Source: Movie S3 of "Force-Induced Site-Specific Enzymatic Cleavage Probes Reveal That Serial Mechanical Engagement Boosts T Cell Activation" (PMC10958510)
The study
The authors build DNA hairpin force probes, fixed to glass and carrying an antigen, that unfold when a T cell receptor pulls hard enough. A "locking strand" can bind the opened hairpin, and an enzyme can then cut it, so the duration of force can be limited. They use OT-1 transgenic mouse CD8+ T cells, whose receptors recognise the ovalbumin peptide SIINFEKL (N4) on MHC.

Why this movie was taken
It images pulling on single probes on a surface with very little antigen (about 1 per square micron) plus ICAM-1 to help cells adhere. The probe is a 4.7 pN short-stem version with a 15-nt locking strand that binds weakly, so opened probes can be imaged without staying locked permanently. One merged panel: a greyscale view of the cells (probably reflection interference, not stated in the text available) with an orange-yellow overlay, presumably the probe tension signal; the dye is not stated. Printed clock 0 to 180 s, 19 frames, so about 10 s apart. Scale bar length not given.

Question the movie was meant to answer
Where and when do tension signals appear under T cells on a low-antigen surface, and how do they change over time?

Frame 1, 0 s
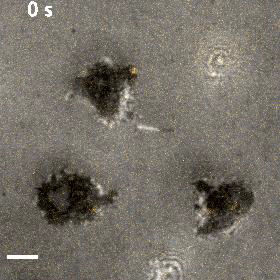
These are OT-1 CD8+ T cells searching a surface that offers few antigens. Their LFA-1 integrins can grip ICAM-1 and hold the membrane close to the glass, while each T cell receptor tests the scattered probes for N4 peptide-MHC. A bound receptor is coupled, directly or through the membrane, to the actin cortex, so flowing or protruding actin can load the bond; above about 4.7 pN the hairpin opens and the probe should light up. The weakly binding 15-nt strand can hold it open briefly, so a signal means recent pulling, not necessarily force at that instant. The experiment asks where and when these pulls occur.

Three cells have already attached and spread, shown by extensive low-intensity areas that probably mark close contact. Their ragged edges and short projections suggest active actin remodelling. Pulling is already under way but confined: the tapering cell has one strong tension focus at the tip of a side projection, the rounder cell a weaker one near its edge, beside the base of a projection, and the third two weak sites within its contact. Most of each footprint lacks clear signal. If the scale bar is 5 µm, these contacts cover roughly 55-85 µm² and so dozens of probes, which suggests that only a small fraction is detectably pulled at once, not that antigen is absent there. The round cell's paler centre probably sits slightly off the glass.

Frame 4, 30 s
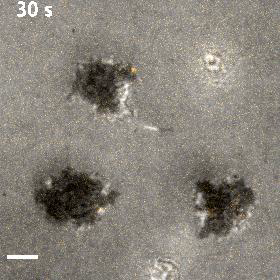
The T cells keep remodelling their contacts while pulling stays confined to a few sites. The rounder cell brings its central membrane down onto the glass: its paler centre fills in over about 20 s, probably as ICAM-1 adhesion spreads and the cell settles. This enlarges the area its receptors can search, yet no clear tension focus appears there, so close contact alone is not enough.

The tapering cell's focus stays at its projection tip even as its opposite, narrow end shortens and blunts. Pulling there is therefore sustained or repeatedly renewed, although brief locking or several neighbouring probes could also prolong the signal. The rounder cell's edge focus is clearest at 20 s and shifts outward by about 0.8 µm if the scale bar is 5 µm. Because probes are fixed, this suggests that successive probes are opening, unless the cell has pulled one loose and carries it. One site in the third cell flares at 10 s and then fades back, while signal on the cell's other side moves nearer the reshaping edge by 30 s, suggesting turnover among its pulls.

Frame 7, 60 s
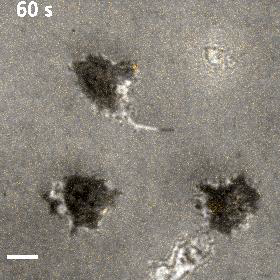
The rounder T cell now sheds one flank and shifts its body the opposite way, as a crawling cell does. It lifts a strip of membrane, first as separate pale pockets, then as a cleft that leaves an outer patch still attached, and its main contact loses about a third of its area between 40 and 60 s. Actin remodelling or contraction may release weaker LFA-1 adhesions there. Its tension focus, on the advancing side, is bright at 40 s and then weakens, and it keeps moving outward, by about 2 µm since 0 s if the scale bar is 5 µm. Either new probes open as the cell advances or the cell drags an opened probe with it.

The tapering cell's main contact becomes smoother and shifts away from its side lobe, yet the focus at the lobe's tip persists, strongest at 40-50 s. A thin process still links this cell to a small attached end, consistent with a retraction tether. Integrins probably anchor these extensions, while cortical pulling keeps or renews load on a few receptors. The third cell also shifts its whole footprint away from its withdrawn corner; its inner signal is brightest at 40-50 s and moves with it, while signal on the other side fades.

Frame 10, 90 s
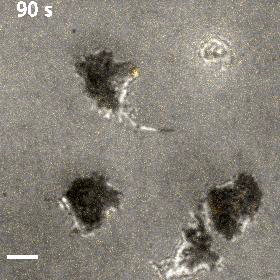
A fourth T cell now lands beside the third, while the established cells keep renewing their pulls. The newcomer, previously visible mostly as bright membrane held off the glass, forms small close contacts by 70 s that merge into a ragged footprint by 90 s, probably through LFA-1 binding to ICAM-1 and actin-driven spreading. No clear tension focus accompanies this. At the average antigen density its contact should already cover a number of probes, so its receptors may simply not yet have bound one or pulled hard enough.

The tapering cell still pulls at its lobe tip, where signal strengthens at 70-90 s. The focus shifts along the tip by under 1 µm if the scale bar is 5 µm, suggesting that neighbouring probes open in turn rather than one staying loaded. The rounder cell releases most of its isolated outer patch; its edge focus rebrightens at 70 s before fading, so the earlier decline was not final. That focus has moved about another micron on the advancing side, keeping up with the cell rather than staying at one fixed place. The third cell smooths its spiky border as its footprint keeps shifting; its weaker inner patch travels with it, and a flank signal appears at 70 s, then disperses, consistent with brief engagement.

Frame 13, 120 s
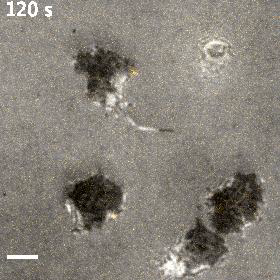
The newcomer T cell is consolidating its contact and polarising, while the established cells keep pulling at a few sites. Its ragged footprint fills into a compact area against the third cell, and its raised membrane gathers into a bright mass on the far side, perhaps an early uropod, a part that migrating T cells hold off the surface [PMC8880789]. It still shows no clear tension focus, reinforcing that adhesion and spreading do not by themselves open probes.

The tapering cell peels up its lower body and the membrane beside its lobe, which become bright and bleb-like, as its remaining contact broadens toward the lobe. The tip focus dips at 100 s, recovers at 110 s and is weaker and more diffuse at 120 s, but never disappears. The tether's far end stays anchored, probably by integrins.

The rounder cell smooths its notched margin and edges forward, but regains little of the area it lost. Its edge focus is distinct again at 120 s, now nearly 1 µm farther along than at 90 s if the scale bar is 5 µm. This is repeated pulling on successive probes at an advancing edge, or a signal the cell carries, rather than renewal at one place. The third cell retains a weak inner patch that fades slightly, with scattered signal elsewhere.

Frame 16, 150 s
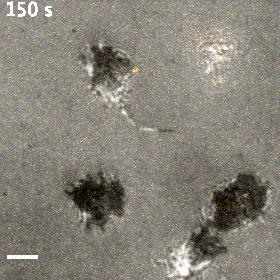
The tapering T cell loses much of its adhesion yet keeps pulling at the same tip. Its close contact falls by about half between 120 and 150 s, and by 150 s membrane is also lifting along the flank opposite the lobe, as LFA-1 adhesions probably release faster than they form. The tip focus meanwhile becomes compact and bright again, so its diffuse state at 120 s was not the end of pulling. Retraction may load the few receptors still engaged there, although brief locking could prolong the signal. The tether now looks interrupted, but its far end stays anchored; varying height above the glass could mimic breaks.

The rounder cell turns spiky again and edges slightly forward with little change in area. Its edge focus pauses in place while it loses about half its strength by 140-150 s, so fewer probes are open there, or the same ones are dimming. The third cell's inner signal becomes a clearer streak near 140 s, then partly disperses. The newcomer reverses its consolidation: its contact narrows as raised membrane enlarges, still without a clear tension focus. Another cell hovers nearby without visible close contact.

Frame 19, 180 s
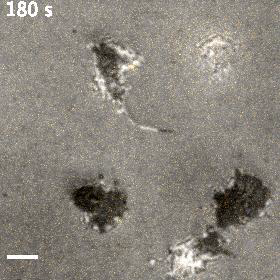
The tapering T cell keeps a tension signal at its lobe tip even as the contact around it comes off the glass. By 160 s membrane has lifted between the lobe and the main footprint, leaving the focus beside a tiny attached patch. The focus stays nearly in place as that patch also lifts. Its signal falls by about a third from 160 to 180 s, but only to about the level of its dip at 100 s; it looks fainter partly because raised membrane brightens behind it. Pulling therefore weakens without clearly ending. A membrane strand may still load the probe, or locking may hold it open after force is lost.

The same cell's main contact narrows, then reaches patchily back toward the tether by 180 s, so adhesion is being redistributed as well as lost. The tether is again continuous, so its earlier gaps were probably height changes rather than breaks.

The rounder cell retracts its spiky margin, leaving small attached remnants. Its weak edge signal moves outward again, ending about 4-5 µm from where it began if the scale bar is 5 µm. The third cell has weak inner signal up to 170 s, then almost none despite continued close contact. The newcomer's contact shrinks further, still without a clear focus.

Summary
OT-1 T cells use LFA-1 on ICAM-1 to hold their membrane against the glass, while actin pulls on receptors that find an N4 probe. Above about 4.7 pN the hairpin opens and should light up, and weak locking may prolong the signal. At 0 s three cells were already spread and pulling at a few sites. The tapering cell kept a focus at its side-lobe tip throughout, fluctuating less than twofold, while it lost most of its contact; the signal was lower at 170-180 s as the lobe lifted, but still present. The rounder cell shed a flank at 40-60 s, losing about a third of its contact, and crept the other way; its edge focus moved along with it, brightening and fading. The third cell also shifted sideways, its inner patch travelling with it, then largely lost signal by 180 s although it stayed attached. A fourth cell landed around 70-90 s, covered most area at 110-120 s, then partly withdrew, without a clear focus. Actin remodelling and integrin turnover probably drove the reshaping; in related OT-1 experiments, slowing actin turnover abolished spreading whereas blocking myosin II changed it little [PMC8880789].

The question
Partly. Tension signals appear at a few small sites: a projection tip (0-180 s), a cell edge (0-180 s, weak at the end) and patches inside one contact (clearest 0-130 s, again near 140 and 170 s). Most of each footprint stays dark, though at this density each spread contact should cover dozens of probes if the scale bar is 5 µm. The fourth cell shows no clear focus from 90 to 180 s. Signals last from about one frame to the whole movie. The tip focus wanders by about 1 µm, whereas the edge focus travels about 4-5 µm. The movie cannot show how long one receptor pulls: frames are 10 s apart, locking outlasts force by an unknown time, and neighbouring probes may merge. Nor does it alone confirm single molecules, or antigen dependence without an antigen-free control. Only a few cells are seen.

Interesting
1. The tapering cell's tip signal outlasts loss of nearby adhesion (60-180 s), even as its main contact falls by about four-fifths from the start. Retraction may load a few engaged receptors, probes may cluster there, or locking may preserve the signal. The persistence is clear, the cause uncertain. Test with actin imaging, myosin II inhibition, a probe without the locking strand and a map of probe positions.

2. The rounder cell's focus and the third cell's inner patch travel with their cells although probes are fixed. Receptors may pull successive probes as the cell advances, or the cell may carry a detached probe or other fluorescent material. The travel is clear, the cause is not. Test with a second, always-on probe dye, faster imaging and an antigen-free surface.

3. The same tapering cell's thin process keeps its far end attached in place from 0 to 180 s while the body moves, without a clear tension focus. Integrins rather than receptors may anchor it. I am confident of the anchoring, much less of the molecule. Test with LFA-1 blockade and integrin tension probes.

